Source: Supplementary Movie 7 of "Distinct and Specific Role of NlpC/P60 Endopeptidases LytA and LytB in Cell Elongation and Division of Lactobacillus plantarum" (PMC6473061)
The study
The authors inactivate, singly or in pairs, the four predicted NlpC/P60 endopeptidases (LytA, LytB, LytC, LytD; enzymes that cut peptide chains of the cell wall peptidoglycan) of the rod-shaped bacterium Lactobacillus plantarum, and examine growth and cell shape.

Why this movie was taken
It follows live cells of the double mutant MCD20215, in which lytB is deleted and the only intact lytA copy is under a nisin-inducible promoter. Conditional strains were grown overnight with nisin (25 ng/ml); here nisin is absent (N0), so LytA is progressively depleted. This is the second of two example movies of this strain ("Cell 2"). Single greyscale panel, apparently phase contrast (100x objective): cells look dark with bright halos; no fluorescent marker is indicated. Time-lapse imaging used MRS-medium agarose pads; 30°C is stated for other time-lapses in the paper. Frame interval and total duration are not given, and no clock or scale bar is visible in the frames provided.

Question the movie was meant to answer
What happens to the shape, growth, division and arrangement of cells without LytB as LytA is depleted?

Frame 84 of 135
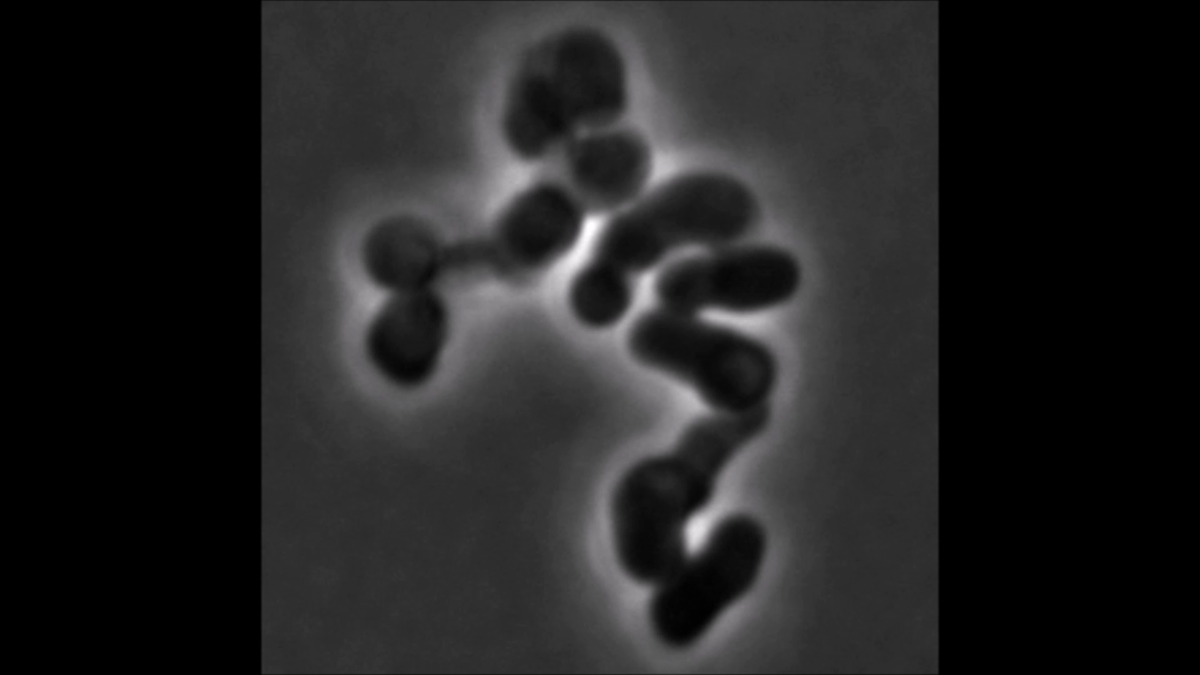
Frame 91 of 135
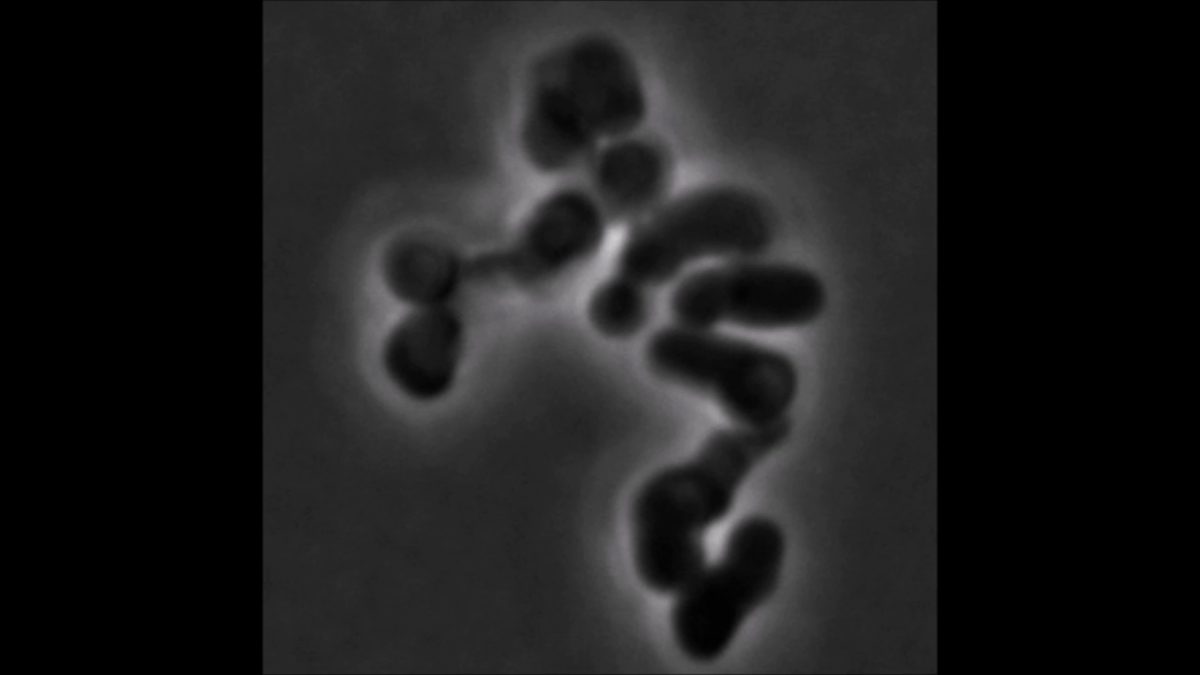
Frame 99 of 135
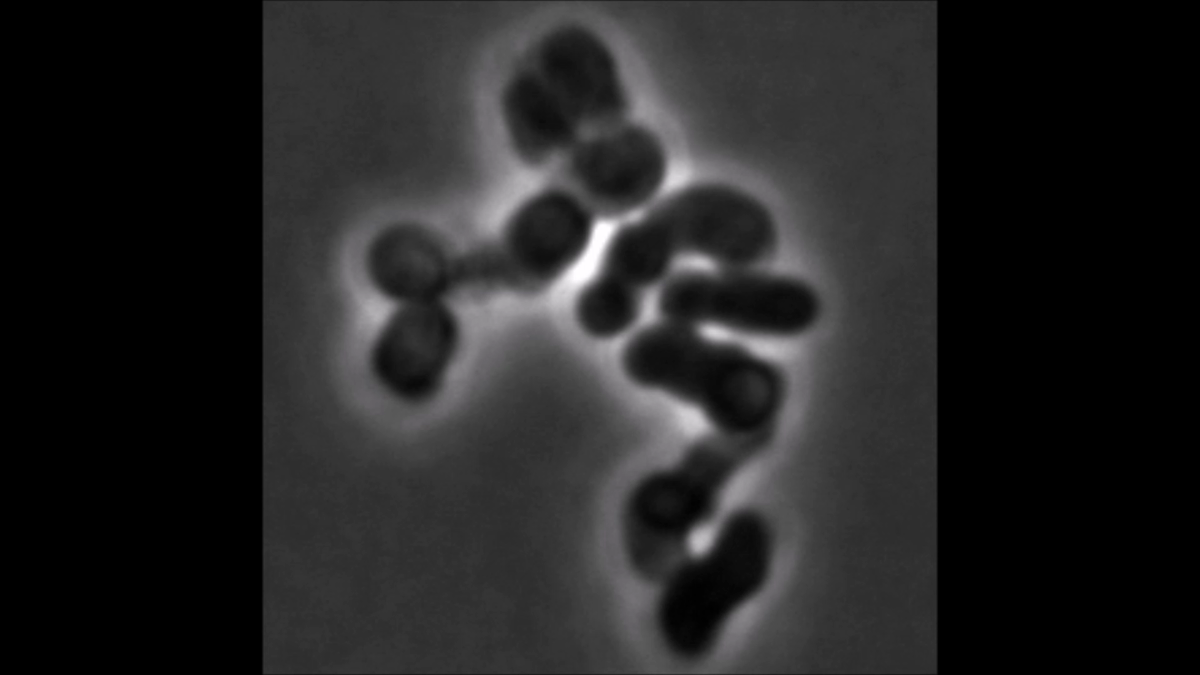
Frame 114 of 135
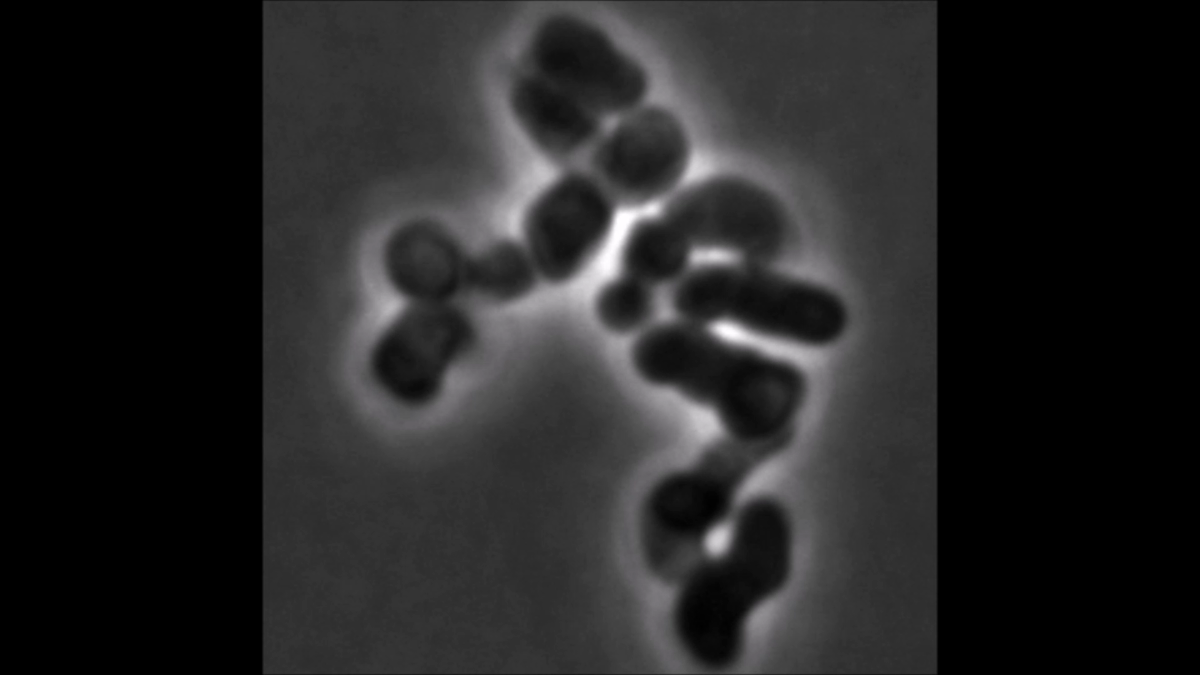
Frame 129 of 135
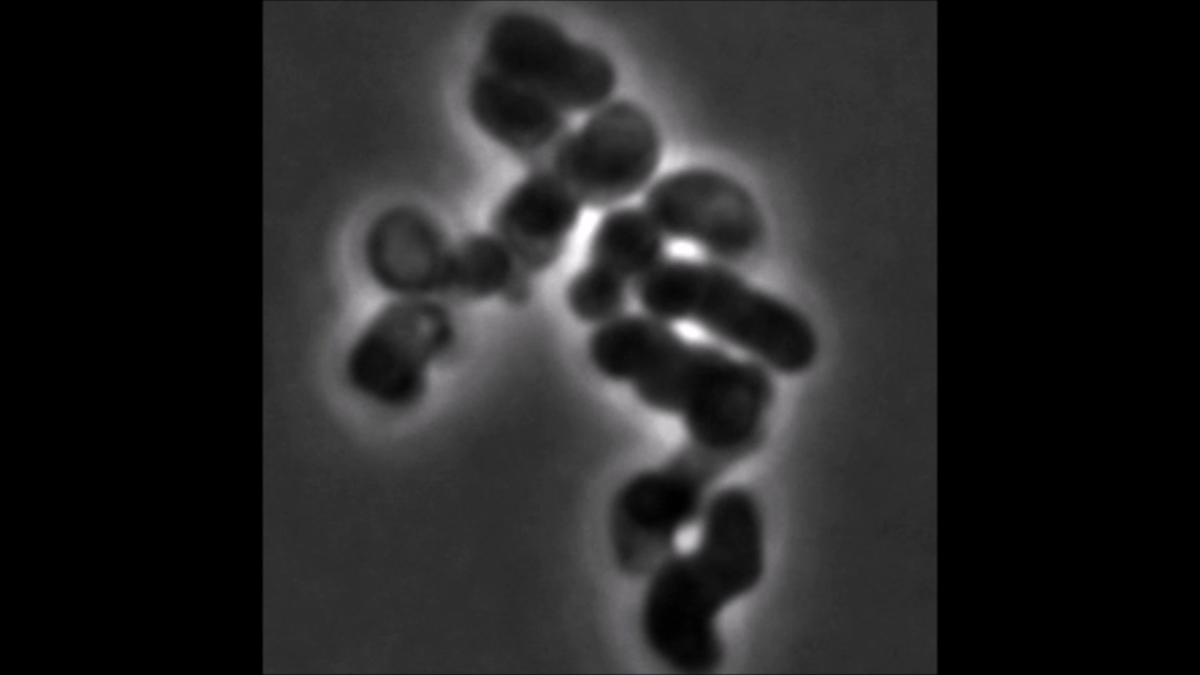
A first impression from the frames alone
One internal compartment empties within one exposure while both attached neighbours stay dark. The frames show a dark compartment at frame 91 that is a pale outline at frame 99 and never refills, while the shoulder and end segment on either side stay dark. Phase darkness tracks dry mass, so sudden lysis behind closed septa is the likely reading (inference). The faint outline keeps its place, so the emptied wall still seems to tether living cells. A chain in which dead sacculi link live compartments would suggest that septa are completed and sealed even where wall integrity fails.

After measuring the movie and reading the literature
One cell in a bacterial chain empties alone
In one movie of a Lactobacillus chain running out of a wall-cutting enzyme, one inner cell loses most of its dark contents between two pictures about ten minutes apart, while the two cells beside it stay dark.

What cannot be tested comes first. This movie has no viability dye, no membrane stain and no z-stack, so neither lysis nor septum closure can be proved, and nothing tests whether the empty wall holds the chain together.

Lactobacillus plantarum without LytB makes chains; as LytA runs out the chains twist and break into misshapen cells. Here one inner compartment of one chain goes from dark to nearly background brightness between two exposures. The file repeats each picture seven or eight times, leaving 18 time points; the supplement's labels place the event between about 120 and 130 minutes.

The event itself is real. Relative to background the compartment reads 0.22 to 0.28 through frame 91, then 0.82 at frame 99 and 1.06 at the end, while 2 of 2 neighbours remain dark. A pale outline stays in place. A search for dark areas turning pale picks this site as the largest change in six movies.

Lysis of a closed-off compartment is the best reading, at about 80% (inference). The main rival is one longer cell whose cytoplasm drew back into the shoulder. Summed phase contrast fell by about a third, which argues against it, but phase is not linear and frame 91 is differently focused. In its favour, I could see no crosswall between the two beforehand, and the shoulder later looks rounder and darker.

Whether the neighbours were alive is unknown. The end segment enlarges by about 21% at one threshold but shrinks at a stricter one, becomes paler with time and reaches the picture edge; the shoulder does not enlarge.

The event is not repeated: 0 of 5 other movies show it, including 0 of 1 of the same strain. Weaker hits in Movies 4, 5 and 6 look like cell movement, judged by eye, and the search misses the slow paling seen in Movie 2. One event cannot tie the loss to the double deficiency.

The biology is mostly expected. The authors report that some small lytB-mutant cells stop growing and lyse, and Supplementary Figure 9 shows single cells paling beside dark neighbours. Supplementary Figure 10B prints this very series, the pale compartment visible but unremarked. Figure 7B shows pale and dark compartments mixed in double-mutant aggregates. In Bacillus subtilis, losing both related endopeptidases stops growth and then lyses cells.

What remains new is one timed example in the double mutant of an inner compartment emptying while both neighbours stay dark. Propidium iodide with a cytoplasmic fluorescent protein and a membrane stain would settle lysis and closure.

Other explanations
1. One longer cell whose cytoplasm drew back into the shoulder, leaving an empty wall end: about 14%. For: no crosswall seen beforehand; the shoulder becomes rounder and later darker (0.43 to 0.12). Against: summed phase deficit fell by about a third instead of being conserved, but phase contrast is not linear, polygons were hand-drawn and frame 91 is differently focused, so this is not decisive. 2. Tilt or focus: about 4%. For: frame 91 focus differs; no z-stack. Against: neighbours stay dark, the paling lasts five exposures, the outline stays in place. 3. Encoding, splice or brightness artefact: about 1%. Against: background varies only 39-49 units, and Supplementary Figure 10B shows the same change. 4. Cell moved away, exposing a gap: about 1%. Against: no extra dark cell appears and an outline remains.

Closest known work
Nearest: PMC6473061 (source, opened): single-cell lysis beside dark neighbours in the lytB mutant, Supplementary Figure 9; same look and same one-interval paling, but small non-growing cells rather than an inner compartment of a double-mutant chain. What is left as new is only that one timed example. PMC7299342 (opened, selected passages): in B. subtilis, depleting one of CwlO and LytE without the other stops growth and then lyses cells, and lysed or dye-positive cells are counted one by one; differs in species and, in the passages read, does not follow neighbours in a chain. PMC3533731 (opened, selected passages): L. plantarum LytA needed for shape and wall integrity, autolysis measured in bulk. PMC3288076 (opened, selected passages): L. casei p75 endopeptidase mutant forms chains; no single-compartment lysis in the passages read.

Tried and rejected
Gradual loss within frames 91-98: rejected, these are duplicates of one exposure. Cytoplasm drawn back: weakened, not excluded. Focus and gain: normalised to background and compared with neighbours. Crosswall before the loss: looked for by axis profile and narrow display range; a neck toward the end segment is seen, none toward the shoulder. Growth of neighbours: my earlier claim that one keeps growing is withdrawn because it depends on threshold. Other movies: weaker hits in Movies 4, 5 and 6 judged movement by eye.

